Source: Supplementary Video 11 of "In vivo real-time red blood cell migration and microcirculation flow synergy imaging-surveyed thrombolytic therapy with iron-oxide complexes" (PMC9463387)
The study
The authors make a clot in a surgically exposed leg vessel of living, anaesthetised ICR mice by wrapping it in filter paper soaked in ferric chloride. They image blood flow with label-free capillary microscopy and laser speckle imaging, without treatment or after a clot-dissolving drug.

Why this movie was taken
It belongs to the series for mice given urokinase (250 u per 25 g) by tail vein, 20-30 min after a clot was detected. It was taken 6 h after injection; others in the series cover before clotting to 12 h. Single grey panel, capillary microscopy, no dye: 420 nm light with crossed polarizers; red blood cells absorb this light, so contrast comes from blood. Camera rate 60 frames per second; whether playback matches is not stated. No clock or scale bar in the frames seen.

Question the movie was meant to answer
What is the state of blood flow and red blood cell movement in the field at this time after urokinase?

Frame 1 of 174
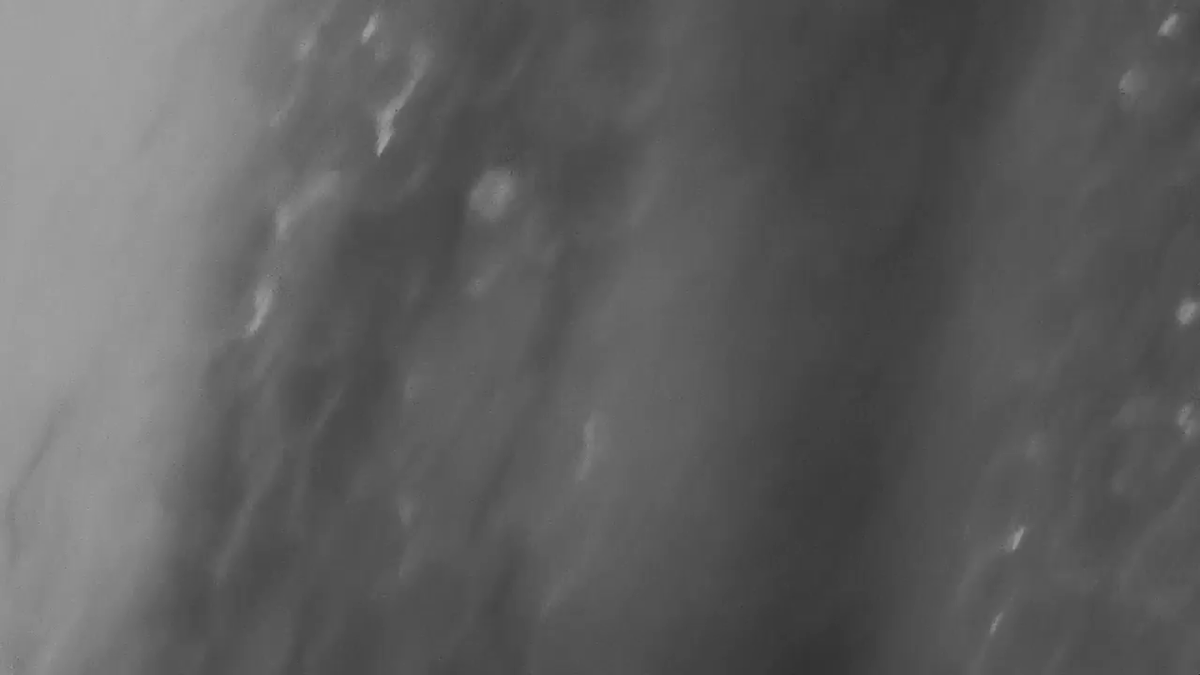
Blood in an exposed leg vessel of an anaesthetised mouse is the subject here, six hours after urokinase. Haemoglobin in the red cells absorbs the 420 nm light strongly, so blood-rich regions look dark against paler tissue. Normally the heart's pressure drives packed red cells along such a vessel while the endothelium keeps its inner surface from clotting. Ferric chloride applied outside a vessel strips that lining by oxidative injury (PMC4116643), and platelets and fibrin then build a clot that traps red cells and narrows or blocks the lumen. Urokinase converts plasminogen to plasmin, which cuts fibrin, so the movie asks whether red cells are moving through the field again.

At this moment blood probably fills one smooth, dark band through the middle, likely a vessel lumen. A mottled strip lies between it and the pale tissue. The mottling could be overlying fat and connective tissue, residual clot or unevenly packed red cells; its streaks follow the vessel's direction, which alone does not show flow. No individual red cells can be resolved, and no sharp-edged plug is evident in the central band. A dark lumen shows that blood is present, but stagnant blood absorbs too, so reperfusion must be judged from movement in later frames.

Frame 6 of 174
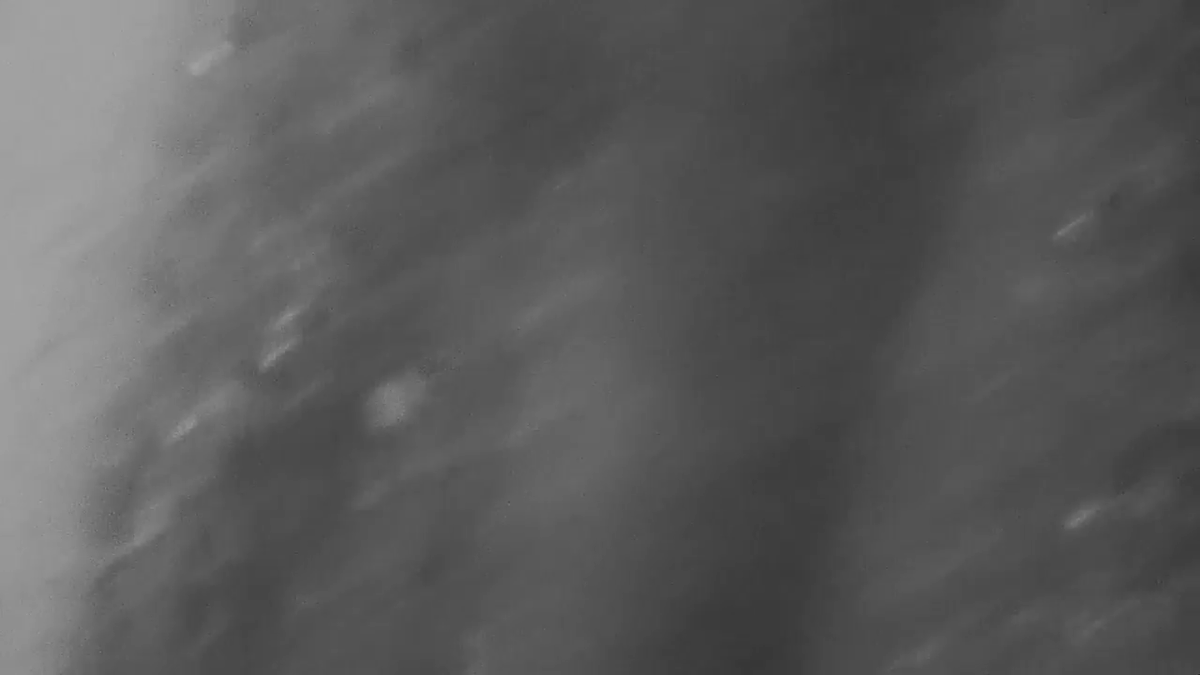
The exposed leg tissue is moving as one piece, so this interval says little about blood flow. The pale tissue edge, the dark band and the small bright landmarks keep their arrangement: the tissue first slides along the vessel, slows, then lurches obliquely across it. Red cells carried by flow would instead slip past these landmarks. Breathing, a muscle twitch or movement of the preparation or microscope could be responsible; so brief a stretch shows no rhythm to separate them.

When the tissue briefly slowed, the mottled region resolved into packed, rounded compartments with pale rims. These are probably fat cells and connective tissue over or beside the vessel, which makes residual clot a less likely explanation. The earlier note's vessel-aligned streaks were largely motion blur; now they slant with the new movement. Inside the dark band no red cells or clumps can be followed, so whether its blood is flowing or stagnant remains open.

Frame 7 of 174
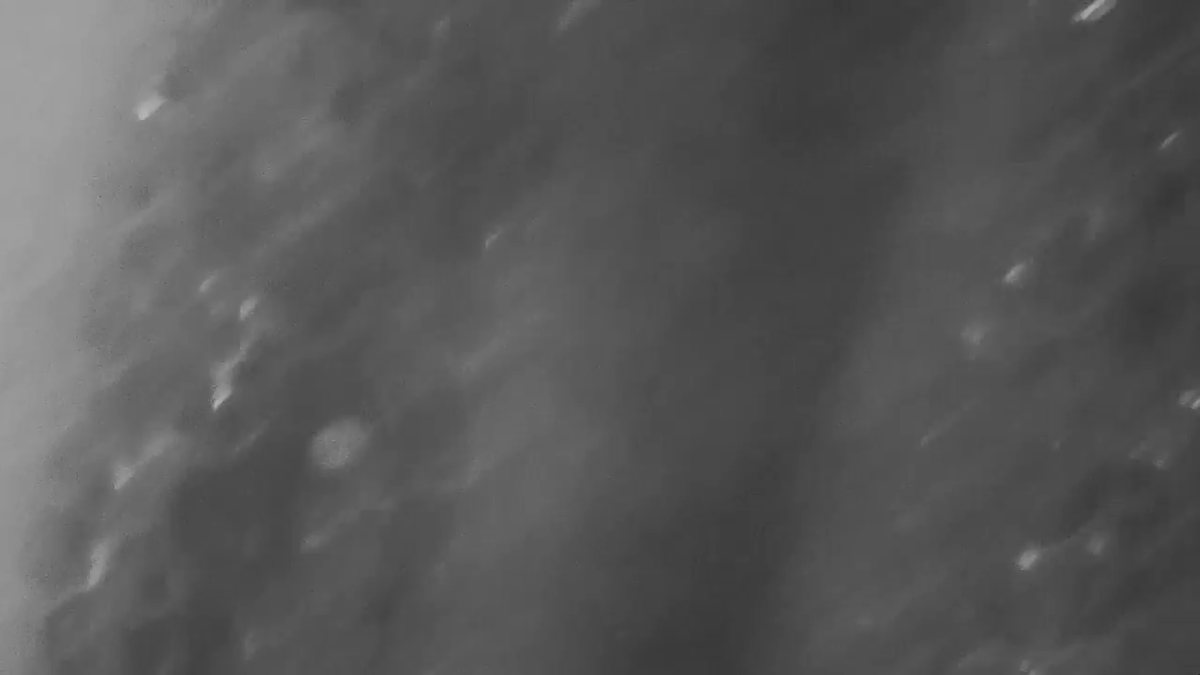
The leg tissue is still being carried obliquely across the vessel's axis as one piece, and the lurch is probably slowing, since the bright landmarks have shortened from streaks towards compact spots. Landmarks on both sides of the dark band move by nearly the same distance in the same direction. The vessel and its surrounding tissue are therefore displaced together, with no visible stretching or widening between them. That fits a push from outside the vessel, such as breathing, a muscle twitch or movement of the preparation or microscope, better than a pulse distending its wall, though one frame step cannot rule out a small pulse.

The dark band keeps its smooth outline and travels with the tissue. No red cells or clumps can be seen slipping along it relative to the landmarks, but the remaining blur and the band's uniform darkness would hide both flow and stasis. Reperfusion after urokinase is still undecided.

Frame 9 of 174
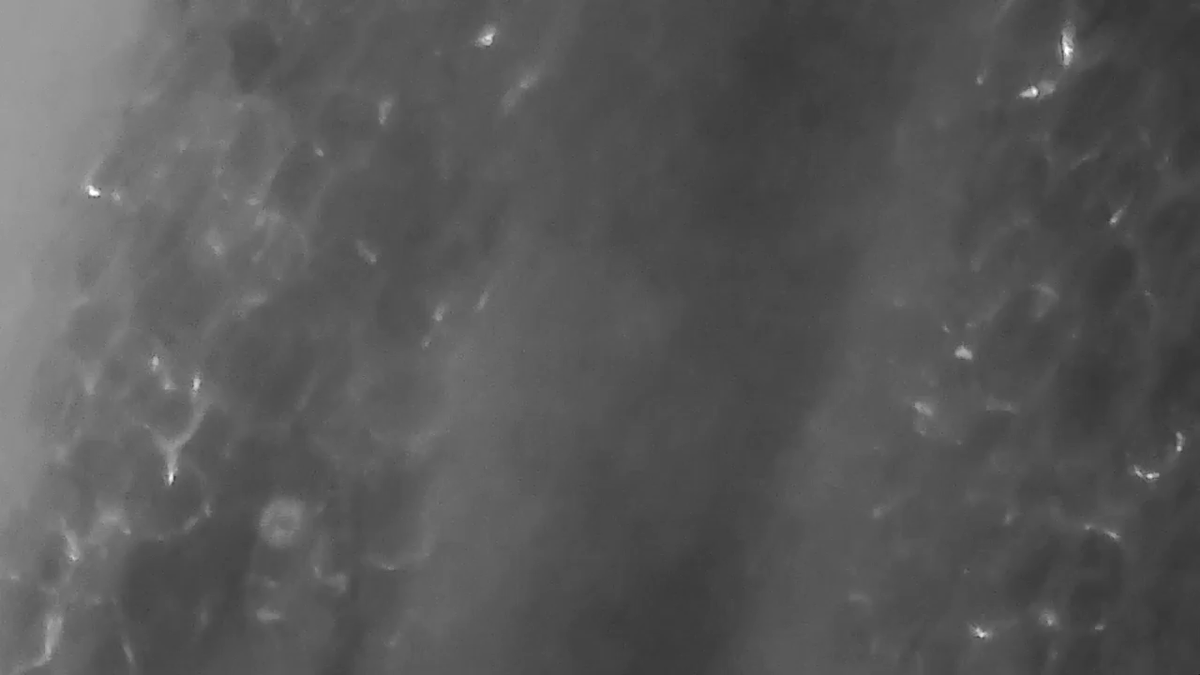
The leg tissue keeps shifting as one piece, now more nearly along the vessel. Its lurch has lost much of its speed, although the last step is longer again than the one before, and its landmarks sharpen into points without the tissue having clearly stopped. Landmarks on both sides of the dark band again move almost equally, so an outside push still fits best.

With the blur gone, closely packed rounded and polygonal compartments with thin pale borders flank the band on both sides. They are probably fat cells with connective tissue between them, so the mottled region is better read as perivascular tissue than as clot or packed blood.

The band itself stays smooth and soft-edged while this tissue is crisp. Its vessel probably lies below the focal plane, which could hide red cells even when the tissue is still; fast flow or uniformly packed, stagnant blood could look similar. Reperfusion remains unsettled.

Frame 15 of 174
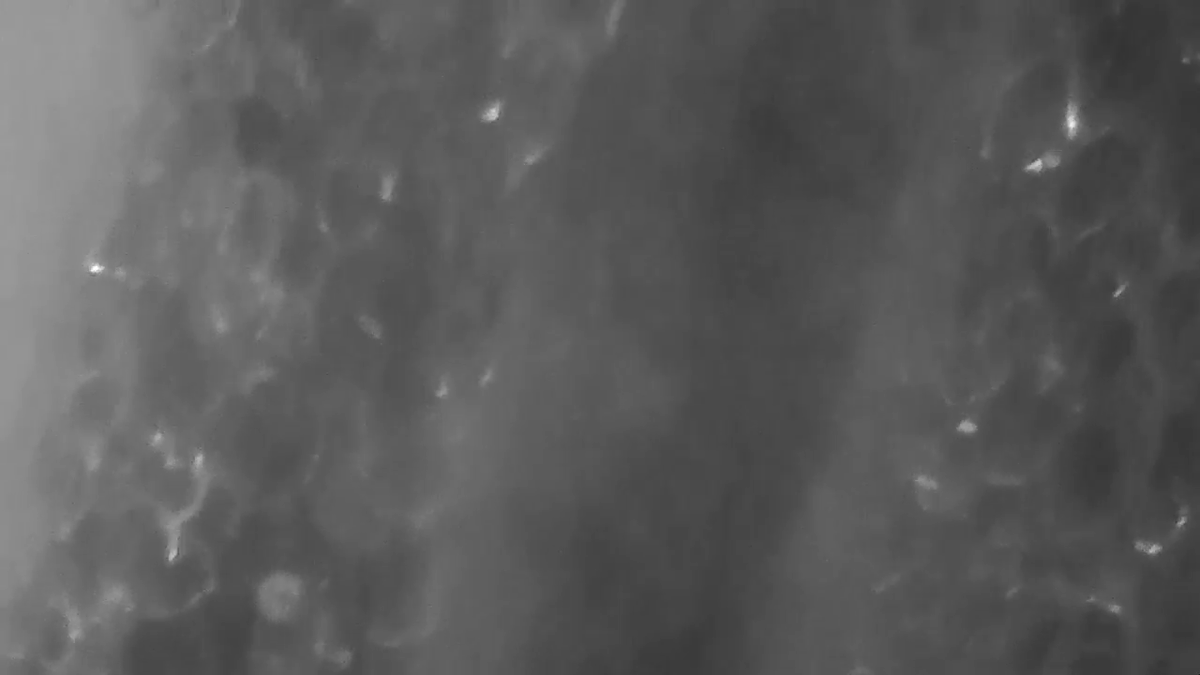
The leg tissue is displaced again as one piece, almost entirely along the vessel, by about one fat-cell width. It starts gently, jumps, then makes a smaller shift; the still moment before this is the same image repeated, so it is not a pause of the animal. Landmarks on both sides of the dark band travel almost equally and keep their spacing across it, so this shows no measurable distension of the vessel. Breathing, a twitch or handling could each push the tissue this way, but no full cycle has been seen that would identify breathing.

The tissue probably also shifts in depth: a small, round, pale-rimmed body among the presumed fat cells loses its hollow look and a branching strand softens. This is likely a focus change, with no sign that the cells themselves are changing.

Within the band, a faint paler patch moves about as far as the surrounding tissue. It probably belongs to the wall, overlying tissue or stationary material rather than to flowing blood. No red cells can be followed, and the repeated image offers no test of flow, so flow deeper in the lumen remains possible and reperfusion unproven.

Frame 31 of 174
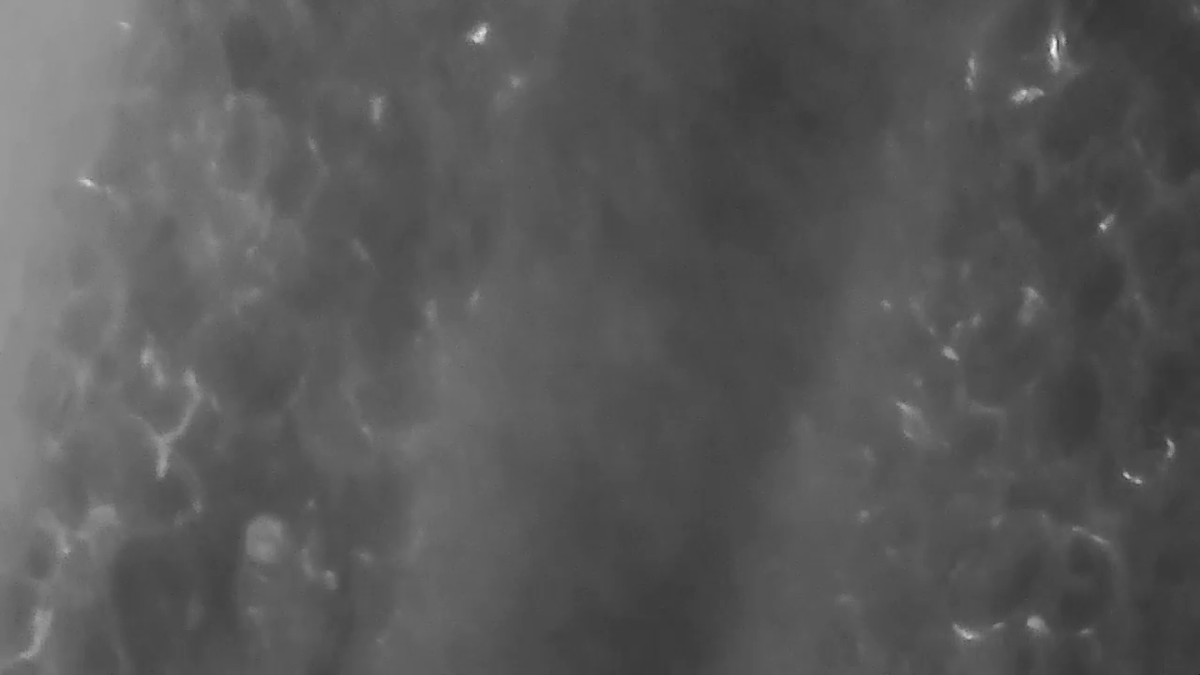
The leg tissue reverses direction. It moves obliquely along the vessel, slows around frames 18-21, then turns back, passes its starting place and is carried well beyond it, fastest toward the end. The slowing is the real turning point, though part of the apparent stop is a repeated image. This reversal suits breathing, another push on the leg or movement of the preparation; without a repeated cycle the source stays unproven. Spacing across the dark band changes too little to show pulsation. The two flanks move slightly unequally by the end, and presumed fat-cell borders sharpen on one side while a branching strand softens on the other, so the tissue probably turns and tilts a little.

The small round, pale-rimmed body gradually drifts along the vessel direction relative to its neighbours, by less than half a fat-cell width. It looks too large for a red cell beside those cells, so it may be a loose lipid droplet or bubble in surface fluid, or sit at another depth. Its drift is not evidence of blood flow. No red cells can be followed in the band, leaving reperfusion undecided.

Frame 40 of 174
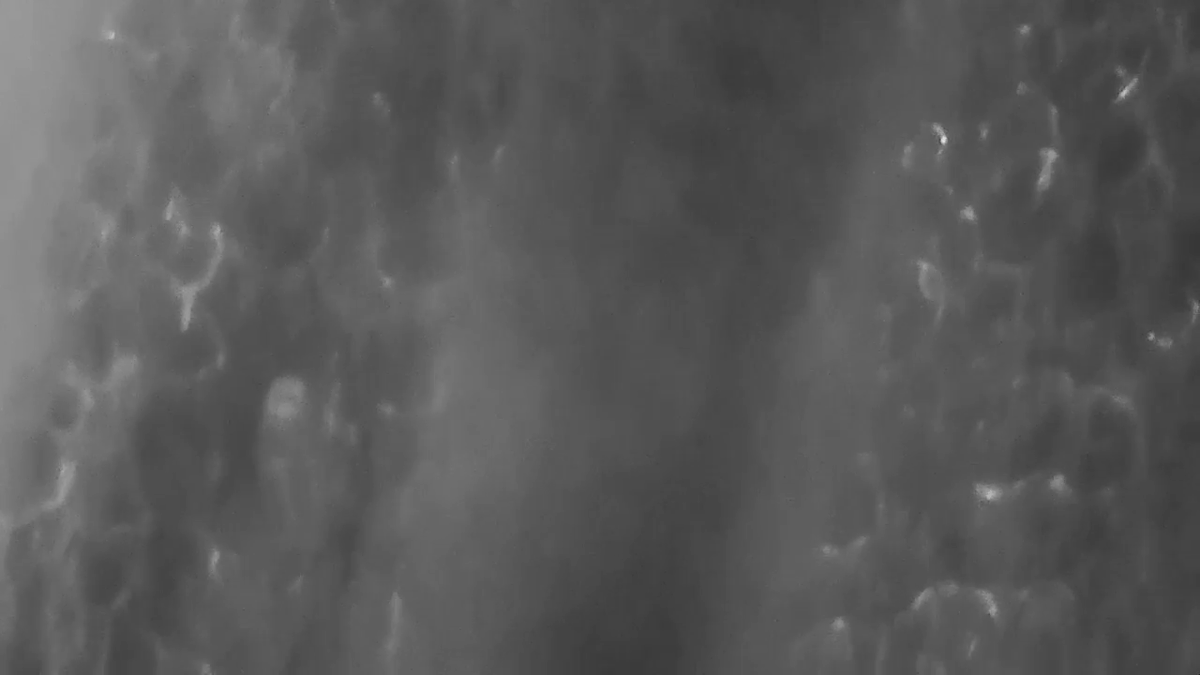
The leg tissue keeps sliding along the vessel without a visible reversal, by close to two fat-cell widths. It moves quickly, shifts obliquely as it slows a little, then continues at a gentler pace. The apparent standstill in between is one image repeated, so it is not the tissue pausing, and the interval cannot be compared reliably with a heartbeat or breath. Fat-cell borders on both flanks travel nearly the same distance, and a bend in the dark band's edge goes with them, so an outside force is probably still carrying wall and fat together. No widening of the band stands out, though a soft edge could hide a small pulse.

The round body now keeps almost the same place beside the branching strand, so its earlier drift has nearly stopped. It may be resting on or caught in the tissue, or the earlier drift may have been partly tilt.

No red cells can be followed within the band. A deep, blurred lumen could hide either flow or stasis, so these frames cannot show whether urokinase restored perfusion.

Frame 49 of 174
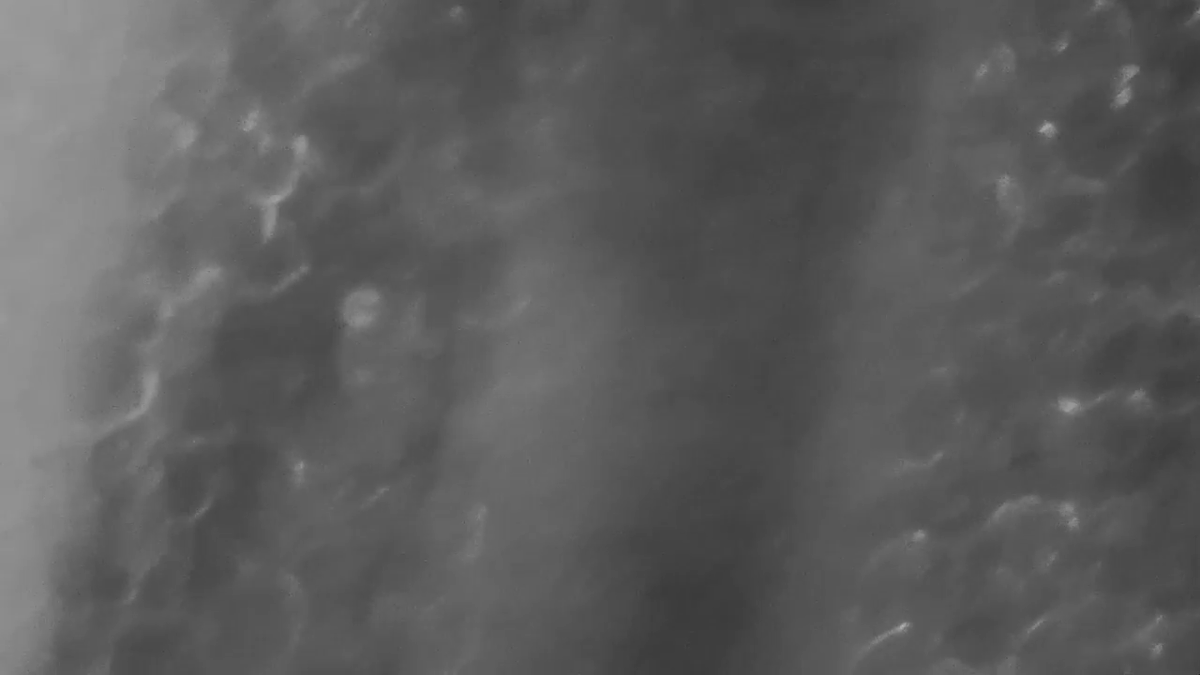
The leg tissue slides along the vessel, rests for about three frames, then is carried mainly across the vessel's axis. Presumed fat-cell borders on both flanks travel almost the same total distance, and the band's edges go with them, so the vessel is again moved with its bed rather than visibly distended. The turn to sideways travel shows the push is not along one fixed line; a combination of breathing, a twitch or handling would fit.

The round body keeps its place at the end of an elongated, pale-rimmed compartment through both movements. This weakens my idea of a loose droplet in surface fluid; it is probably held in or on the tissue.

The pause offers a better test of flow, yet no red cells or clumps can be followed. The band is about three fat cells wide, so many layers of red cells probably overlap and average into a uniform shadow, especially out of focus. Absence of visible movement therefore does not prove stasis, and reperfusion remains undecided.

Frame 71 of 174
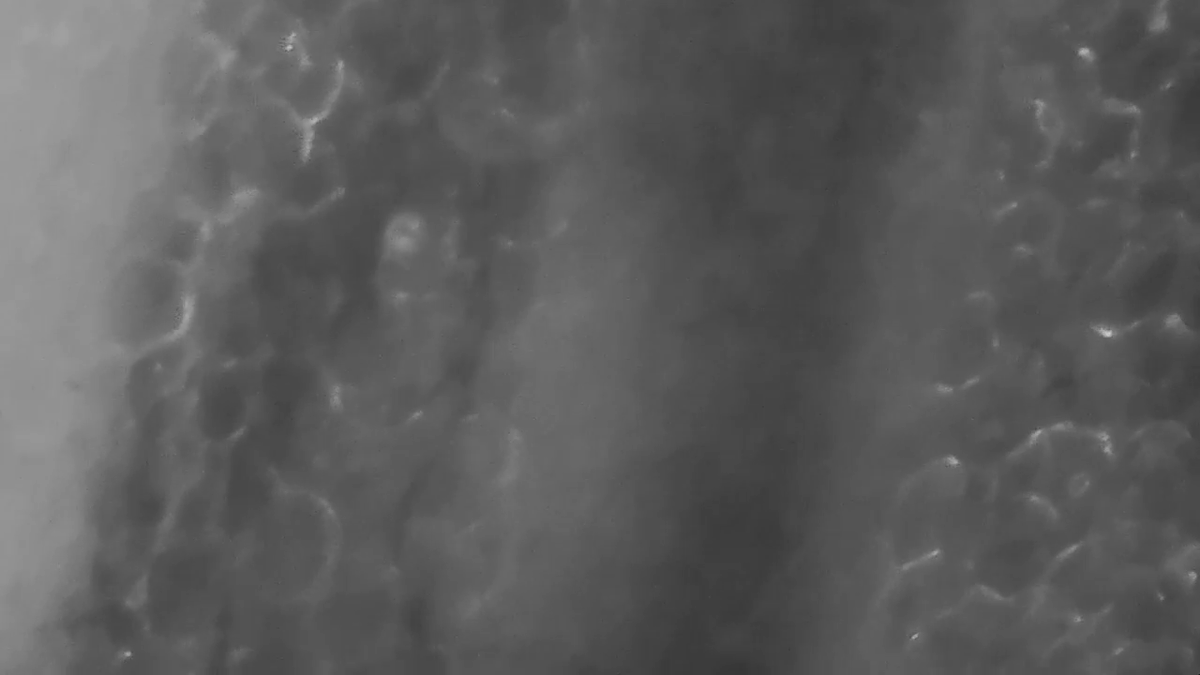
The leg tissue now creeps along the vessel, with a small sideways component, by close to one fat-cell width. It finishes its sideways shift, almost stops around frames 50-52, then advances slowly with only slight wavering and gains some speed toward the end. The band keeps its width to within about two per cent throughout, so the vessel shows no measurable pulse of its own. If playback keeps the 60 per second camera rate, this creep lasts about a third of a second. In other work, anaesthetised mice ran at roughly 240-280 heartbeats and 150-180 breaths a minute (PMC8222234), so the creep outlasts a heartbeat at those rates but could fit a breath or slow movement of the preparation.

Slower motion and probably better focus bring out a honeycomb of rounded cells on both flanks, strengthening the perivascular fat reading. The round body shows a pale rim with an uneven interior and stays fixed beside its compartment, so it is probably part of the tissue; its identity remains unknown.

This is the best test of flow so far. Faint shading within the band moves with the fat, rather than slipping past it, and no red cells can be traced. That shading is probably wall, overlying tissue or stationary material. Blood lying deeper, or flowing too fast for this frame rate, could still go unseen.

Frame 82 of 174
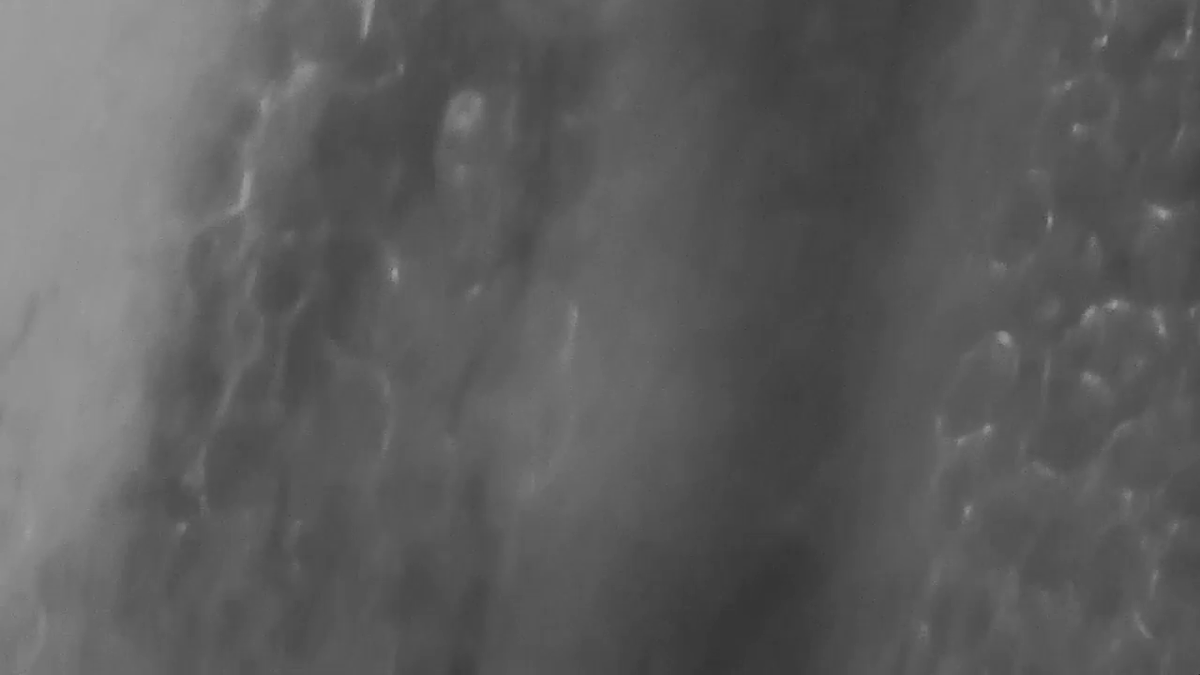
The leg tissue is carried further along the vessel, unevenly. It shifts along and slightly across the vessel, reverses its sideways drift, restarts gently, then jumps obliquely by nearly one fat-cell width in a single step. The apparent rest in the middle is a repeated image, so it is not the tissue settling. The final jump is too abrupt for slow settling alone; a breath, a twitch, handling or a shift of the preparation remain possible.

Fat-cell borders on both flanks travel almost equally, so the vessel again moves with its bed without clear distension. The round body stays beside its compartment, supporting its attachment to tissue, and its uneven interior softens, probably through blur or defocus.

A thin dark line enters view in the pale tissue. It could be a small blood-filled vessel or merely a crease. In the main band, no red cells can be followed, and the repeated image offers no extra test. The band's shading cannot distinguish flow from stasis, so reperfusion remains undecided.

